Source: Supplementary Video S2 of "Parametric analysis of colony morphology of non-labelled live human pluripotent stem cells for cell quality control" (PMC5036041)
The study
The authors image living, unlabelled human pluripotent stem cell colonies with an automated phase-contrast incubator microscope (BioStation CT, 4× objective), recognise colonies by software and measure their shape with many parameters. They compare the human iPSC line 201B7 with its subclone 201B7-1A, which gained an extra copy of chromosome 12 after prolonged culture.

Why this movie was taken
It is the time course of 201B7-1A; Supplementary Video S1 is the matching one of 201B7. Top: raw phase-contrast images, no stain or fluorescent marker. Bottom: the same field, with coloured regions marking the areas the software recognised as colonies. The colours are added by image processing and do not report a molecule; the meaning of each hue is not stated. A label counts whole days (0days in the first frame, 1days in the last usable one), so exact times are not known; the frame interval is not stated for this movie. No scale bar is visible.

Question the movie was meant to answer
How do the shape, edges and size of 201B7-1A colonies change over time in culture, and which areas does the software recognise as colonies?

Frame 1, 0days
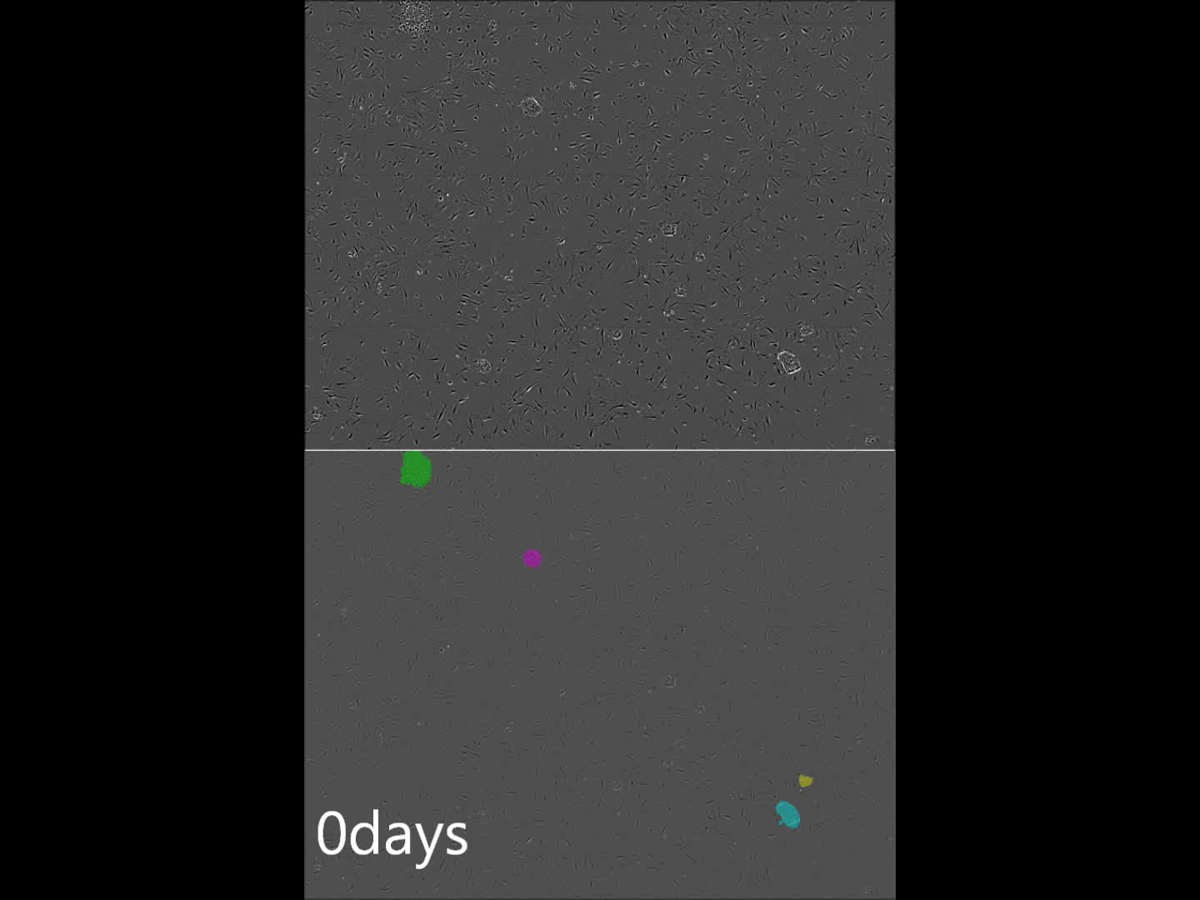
Human iPSCs of the subclone 201B7-1A are growing here as small, separate colonies among many thin, spindle-shaped cells, which are probably fibroblast feeders supplying matrix and secreted factors. In human pluripotent cultures generally, E-cadherin junctions and contractile actin hold the cells in a tight epithelial sheet. A colony enlarges as its cells divide and its margin spreads, and it may fuse with neighbours, so its outline reflects the balance between proliferation, cohesion and migration. The extra chromosome 12 could shift that balance: it carries NANOG and cell-cycle genes, and in other work its gain favours growth or survival. This movie follows growth and shape without a label, so it cannot by itself show gene dosage or pluripotency.

The culture is at an early, sparse stage, with most of the surface still held by the spindle cells. The iPSCs form a few islands and about ten smaller clusters, several with a bright phase rim that suggests compact, raised cells not yet flattened. The largest island, cut by the field edge, looks more granular, so its cells may be looser or differently spread. The software accepts only four islands as colonies; most of the smaller clusters are left out, probably because they are too small or weakly textured.

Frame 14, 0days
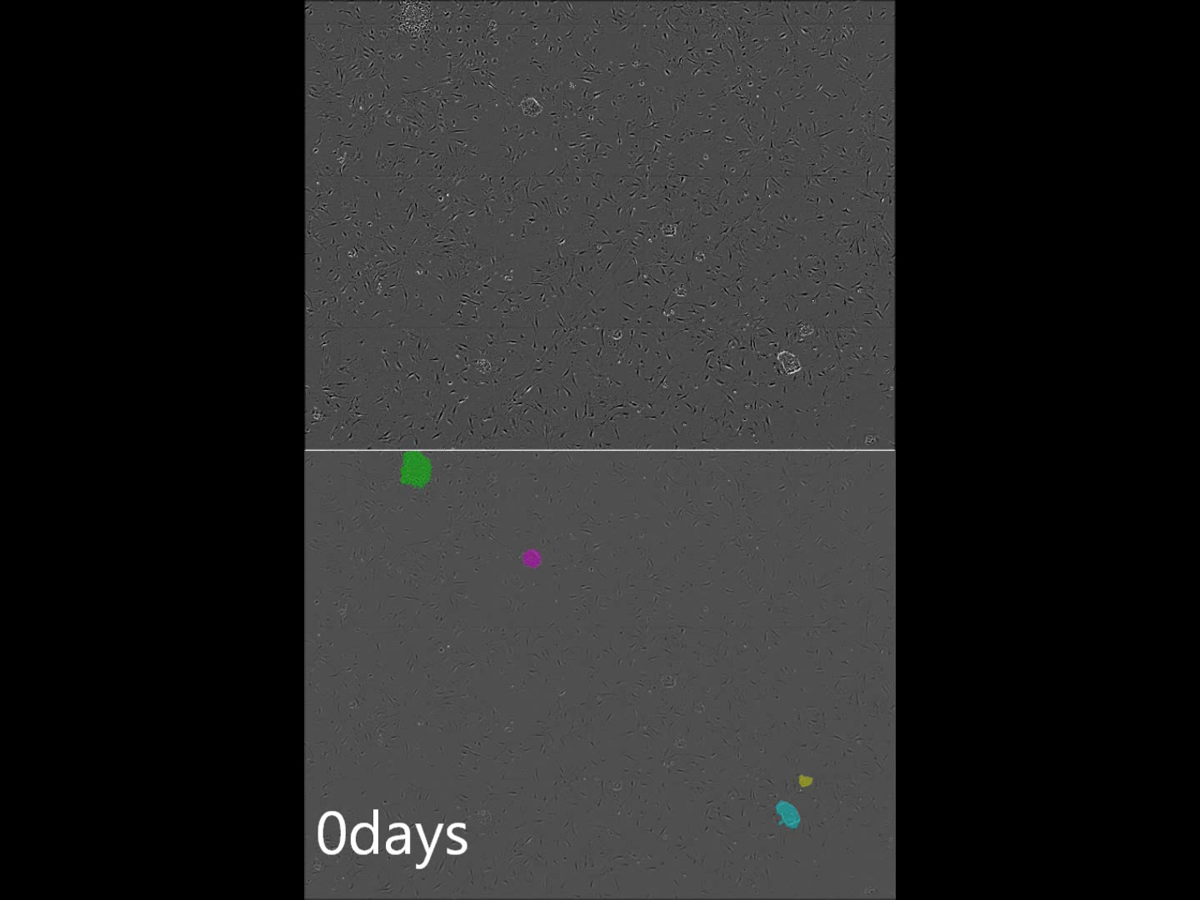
The iPSC colonies did not visibly grow, spread or fuse over this interval. The same four islands are recognised with unchanged outlines, and the small clusters remain separate and unrecognised. The compact colonies keep their bright phase rims, so there is no sign yet that their margins are flattening onto the surface.

The spindle cells also hold the same positions and orientations. Fibroblasts in culture generally crawl fast enough to be displaced within hours, and iPSCs in other work divided about every 15 hours (PMC10878516), so complete stillness of both cell types means that the movie is almost certainly holding one recorded image. The lack of growth therefore says nothing about whether the extra chromosome 12 alters proliferation. The steady outlines do not test how reliably the software recognises colonies either, because they most likely belong to a single analysed image.

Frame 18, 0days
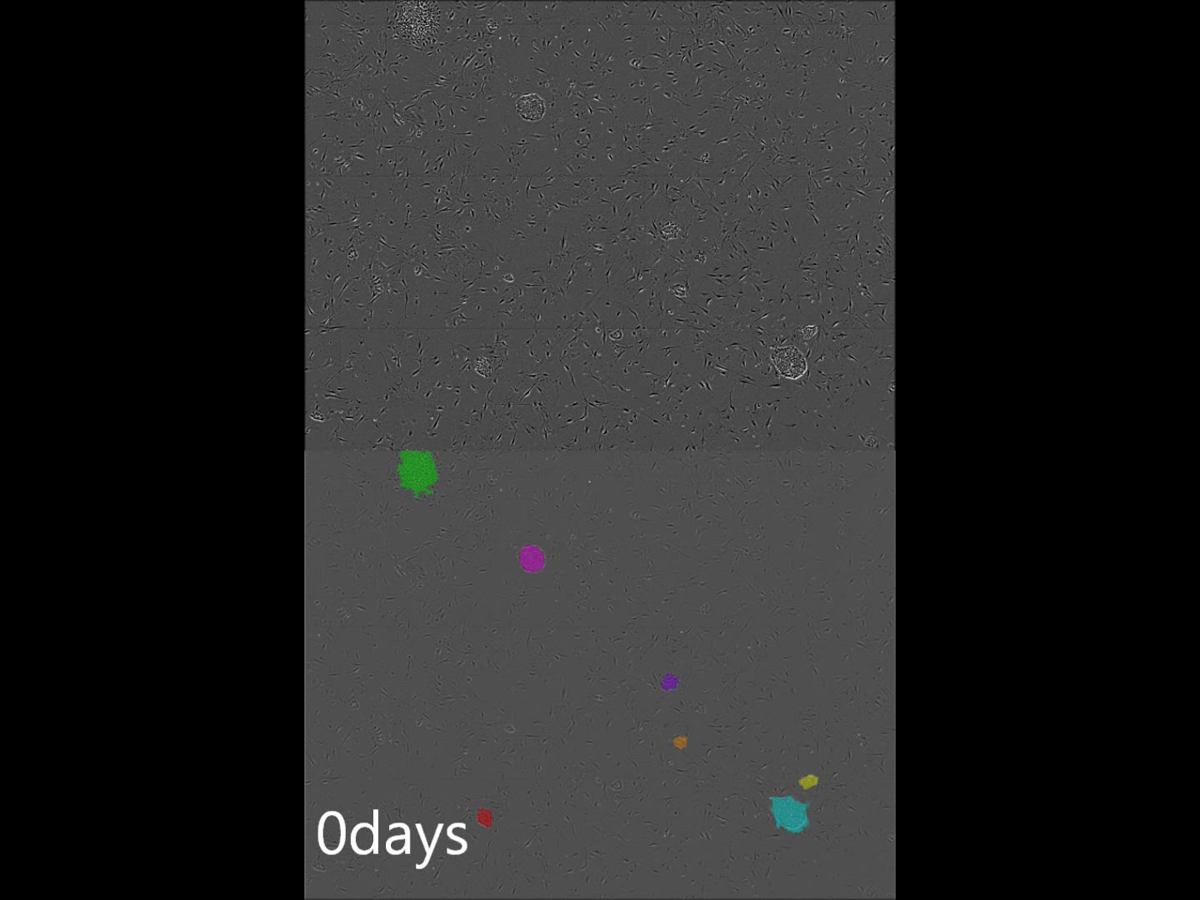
The 201B7-1A colonies have now clearly expanded while staying separate. The round colony and the large one near the lower right corner each cover roughly twice their former area. If the day label is right, less than a day has passed, so division alone would have to be fast; flattening and spreading of the once-compact cells probably adds to it, although phase contrast cannot separate the two.

The margins differ: the round colony keeps a smooth, bright rim, as expected where junctions and contractile actin tension the edge evenly. The island cut by the field edge has become more ragged, and the large lower colony more angular, probably because parts of their edges advance unevenly among the feeders, though the software may include adjoining spindle cells.

The three newly recognised colonies were already visible as clusters, so they crossed a detection threshold rather than forming anew. The spindle cells have rearranged, which supports the earlier suggestion that the previous stillness was a held image.

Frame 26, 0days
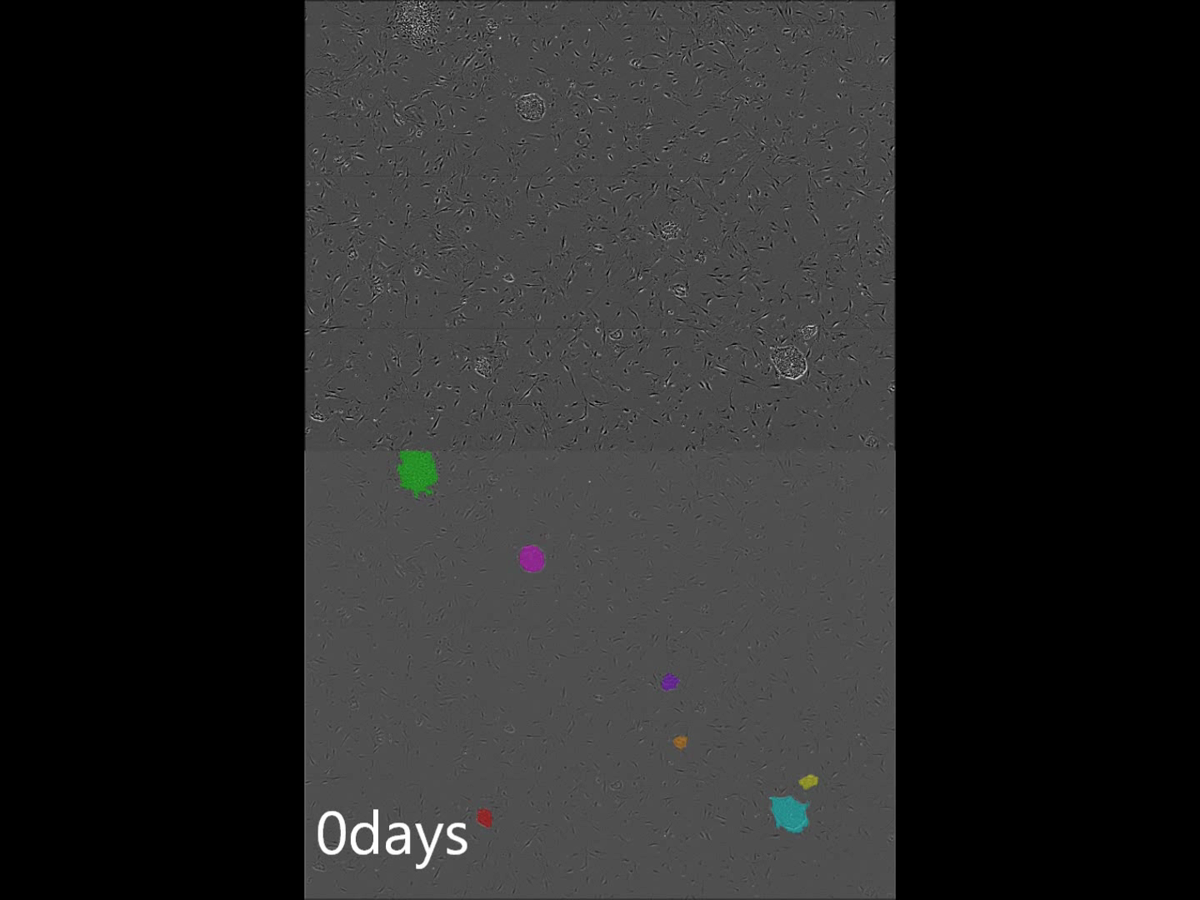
The 201B7-1A colonies show no further growth, spreading or fusion over this interval. All seven recognised colonies keep the same outlines, down to the ragged fringe of the island at the field edge. The small colony beside the large angular one still has a gap of open surface between them.

The spindle cells have not moved either, although they had rearranged by the previous time point. Migration and division are unlikely to have paused in both cell types at once, so the movie is most likely holding one recorded time point again. The stillness is therefore not evidence of growth arrest or contact inhibition.

If so, the colonies' expansion is sampled in steps: the earlier near-doubling in area happened between two recordings, and its apparent abruptness says nothing about how steadily the cells divided or spread. The effect of the extra chromosome 12 on growth remains untested here.

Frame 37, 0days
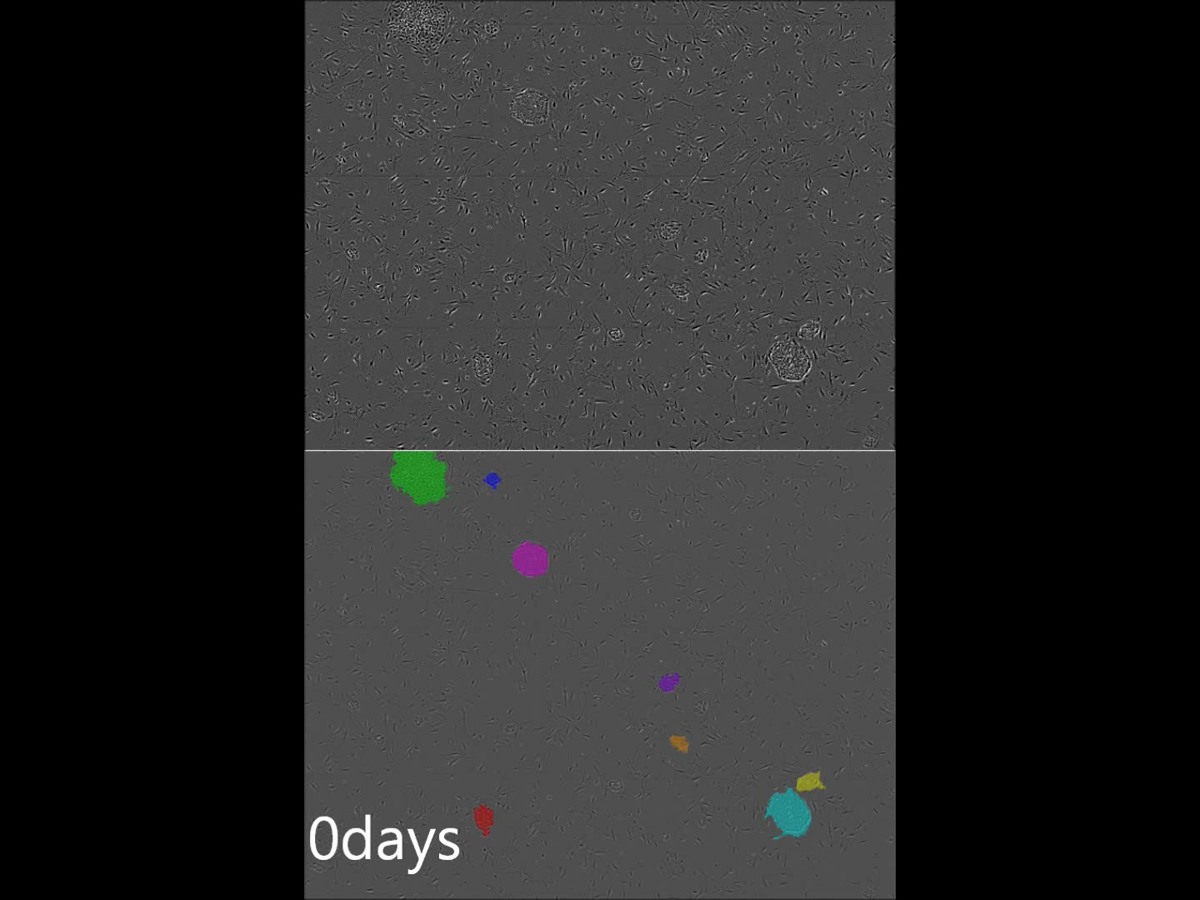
The 201B7-1A colonies have expanded again, probably by division and spreading together. The round colony covers nearly twice its previous area, while its bright phase rim has dimmed, as expected when raised cells flatten and the margin advances. If the label is right, it has more than tripled in under a day. In other work iPSCs divided about every 15 hours (PMC10878516), and a human embryonic stem cell line with trisomy 12 doubled in about 28 hours (PMC11126453), so division would need help from flattening, although their shares cannot be measured here. Growth is uneven: the edge island gains about 70% and the large lower colony nearly half, while the recognised small clusters gain from about a third to a doubling.

That island's fringe is less ragged, and the large colony's corners have rounded in phase contrast, so the raggedness I noted earlier was transient, or partly adjoining spindle cells. Junctional cohesion and edge tension could round the margins as they advance. The remaining thin spur on the large colony follows a spindle cell lying along its edge.

The large colony and its small neighbour now nearly touch but remain recognised separately, so fusion is not established. One further existing cluster, beside the edge island, is newly recognised.

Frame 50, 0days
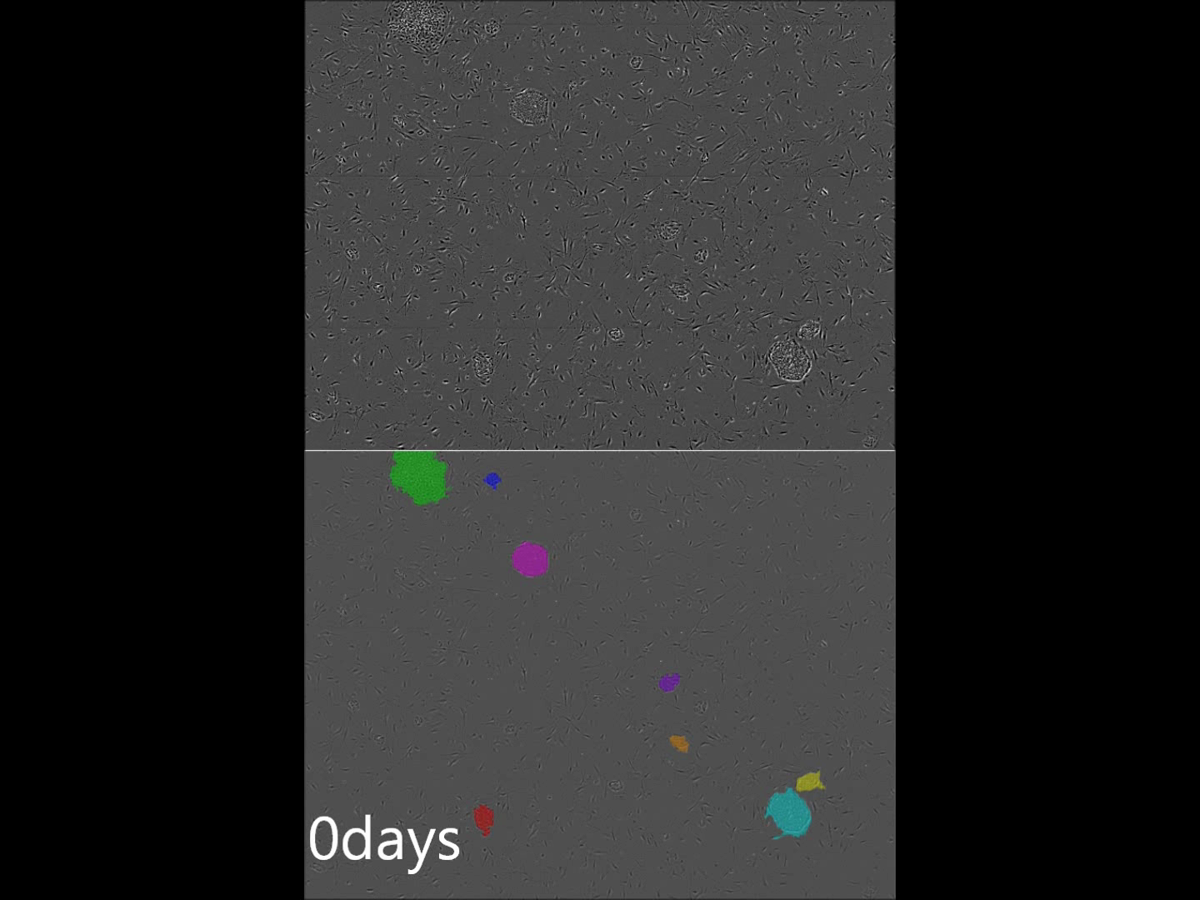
The 201B7-1A colonies did not visibly grow, spread or fuse over this interval. All eight recognised colonies keep their outlines, and the spindle cells between them hold the same positions. As in the earlier pauses, stillness in both cell types points to one recorded time point being held, so it is not evidence that division or migration stopped.

The large colony and its small neighbour remain closely apposed but are still recognised as two. Each keeps its own rim in phase contrast, so the movie does not show that their cells have formed shared junctions. The large colony's thin spur also persists, but because the image is probably the same one, this cannot tell whether it is a stable protrusion of the colony or a spindle cell included by the software.

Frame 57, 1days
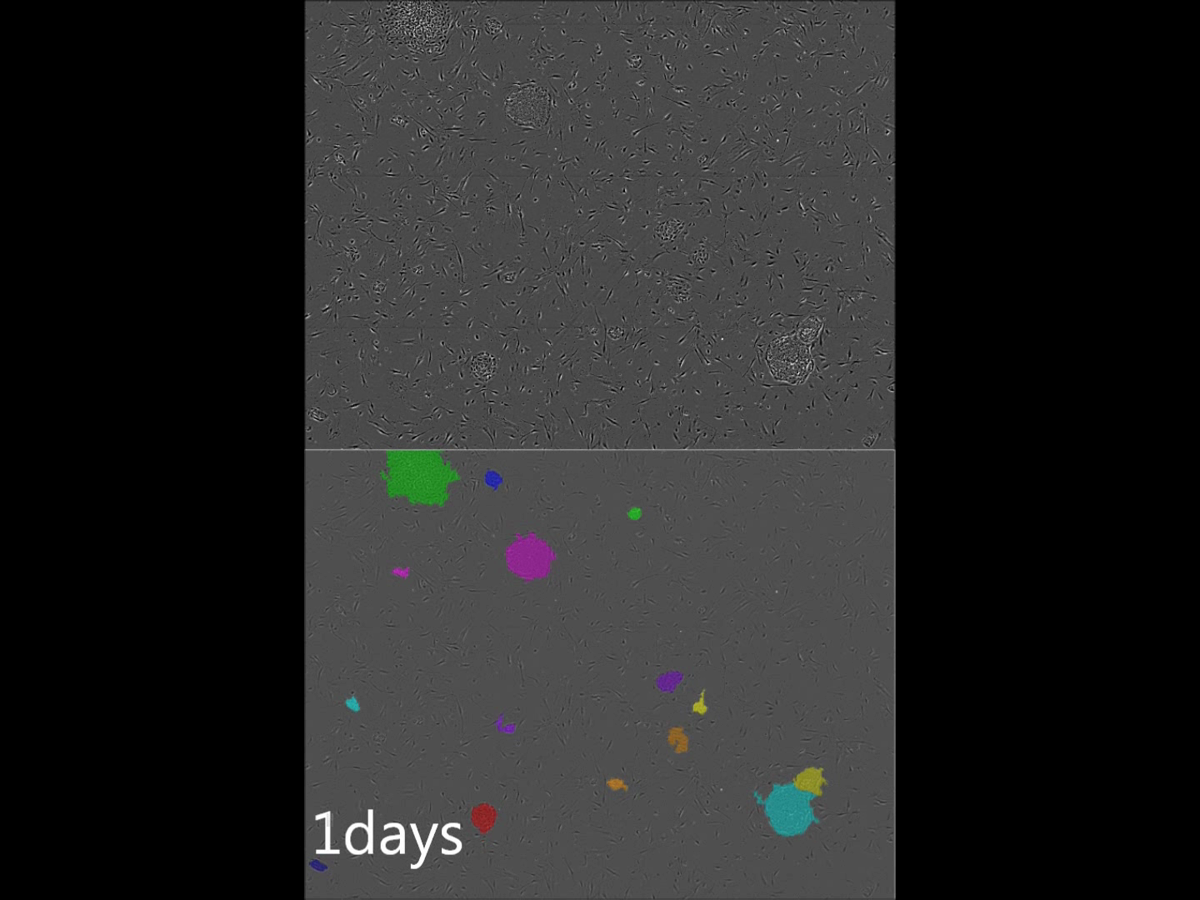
The 201B7-1A colonies have spread outward again, and the large colony has met its small neighbour. Their recognised areas now share a border, but the software still separates them, and phase contrast cannot show whether E-cadherin junctions have formed across it. The round colony gains roughly two-thirds in area as its phase rim fades further, which again fits flattening added to division; the large colony gains about a third.

The round colony's recognised outline has become scalloped, yet in phase contrast the colony itself keeps a fairly smooth edge with spindle cells lying against it. The bumps mostly fall on these cells, so the scallops are probably feeders included by the software rather than iPSCs pushing out. Some prongs of the edge island's fringe, ragged again, also lie over spindle cells. The outlines therefore do not contradict the earlier suggestion that cohesion and edge tension keep compact margins smooth. The lower-left colony becomes rounder.

Seven more clusters are recognised, making fifteen; they were mostly visible already, so this is not new colony formation. The hooked and tailed outlines among them probably include spindle cells or miss part of a cluster.

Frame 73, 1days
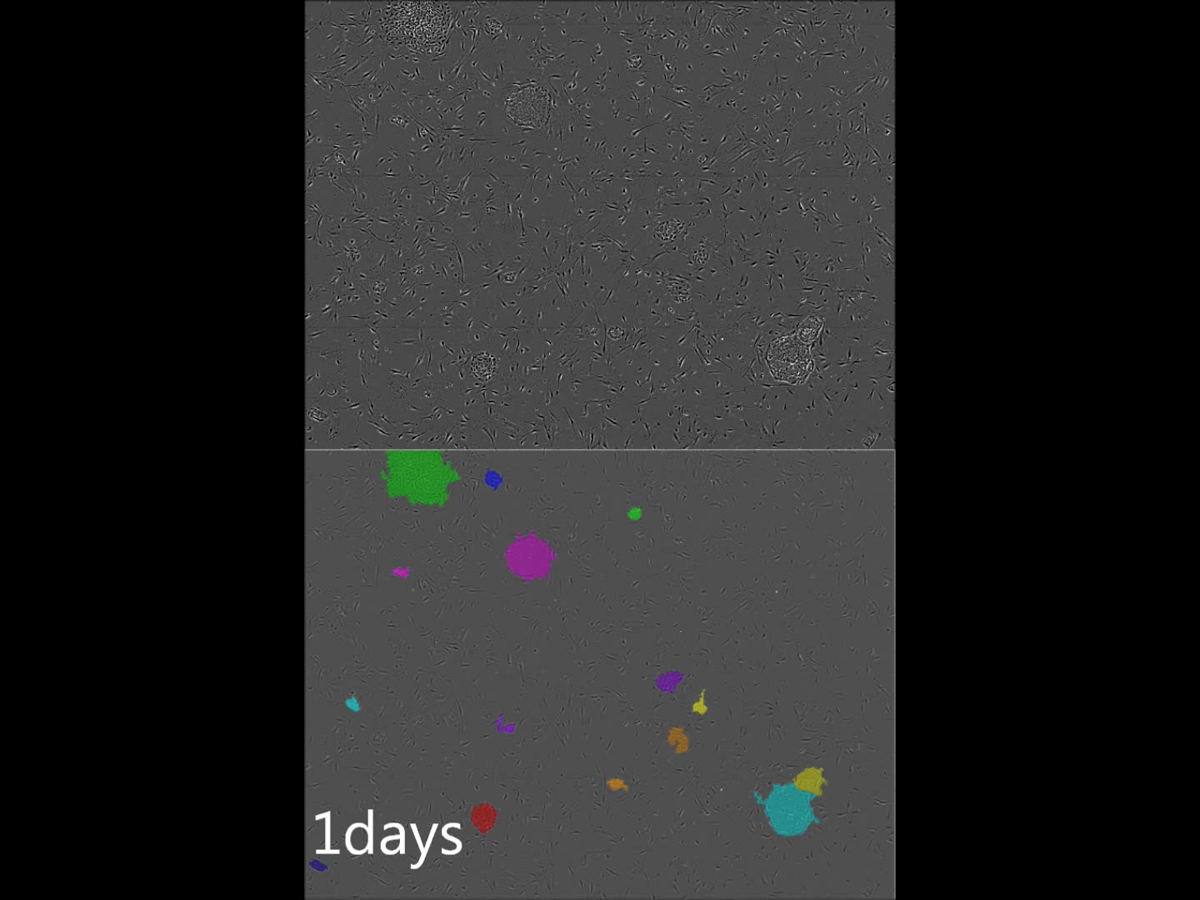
The 201B7-1A colonies did not visibly grow, spread or fuse over this interval. All fifteen recognised colonies keep their outlines, including the scalloped trace of the round colony and the ragged fringe of the edge island, and the spindle cells between them have not moved. As in the earlier pauses, stillness in both cell types points to one recorded time point being held, not to a stop in division or migration.

The large colony and its small neighbour therefore remain in contact without progressing further. In human pluripotent cultures generally, touching colonies can merge into one sheet as junctions form and cells rearrange across the border. Here the pair keeps a visible waist and a separate rim around the smaller colony, so the movie supports contact but not yet a merged epithelium.

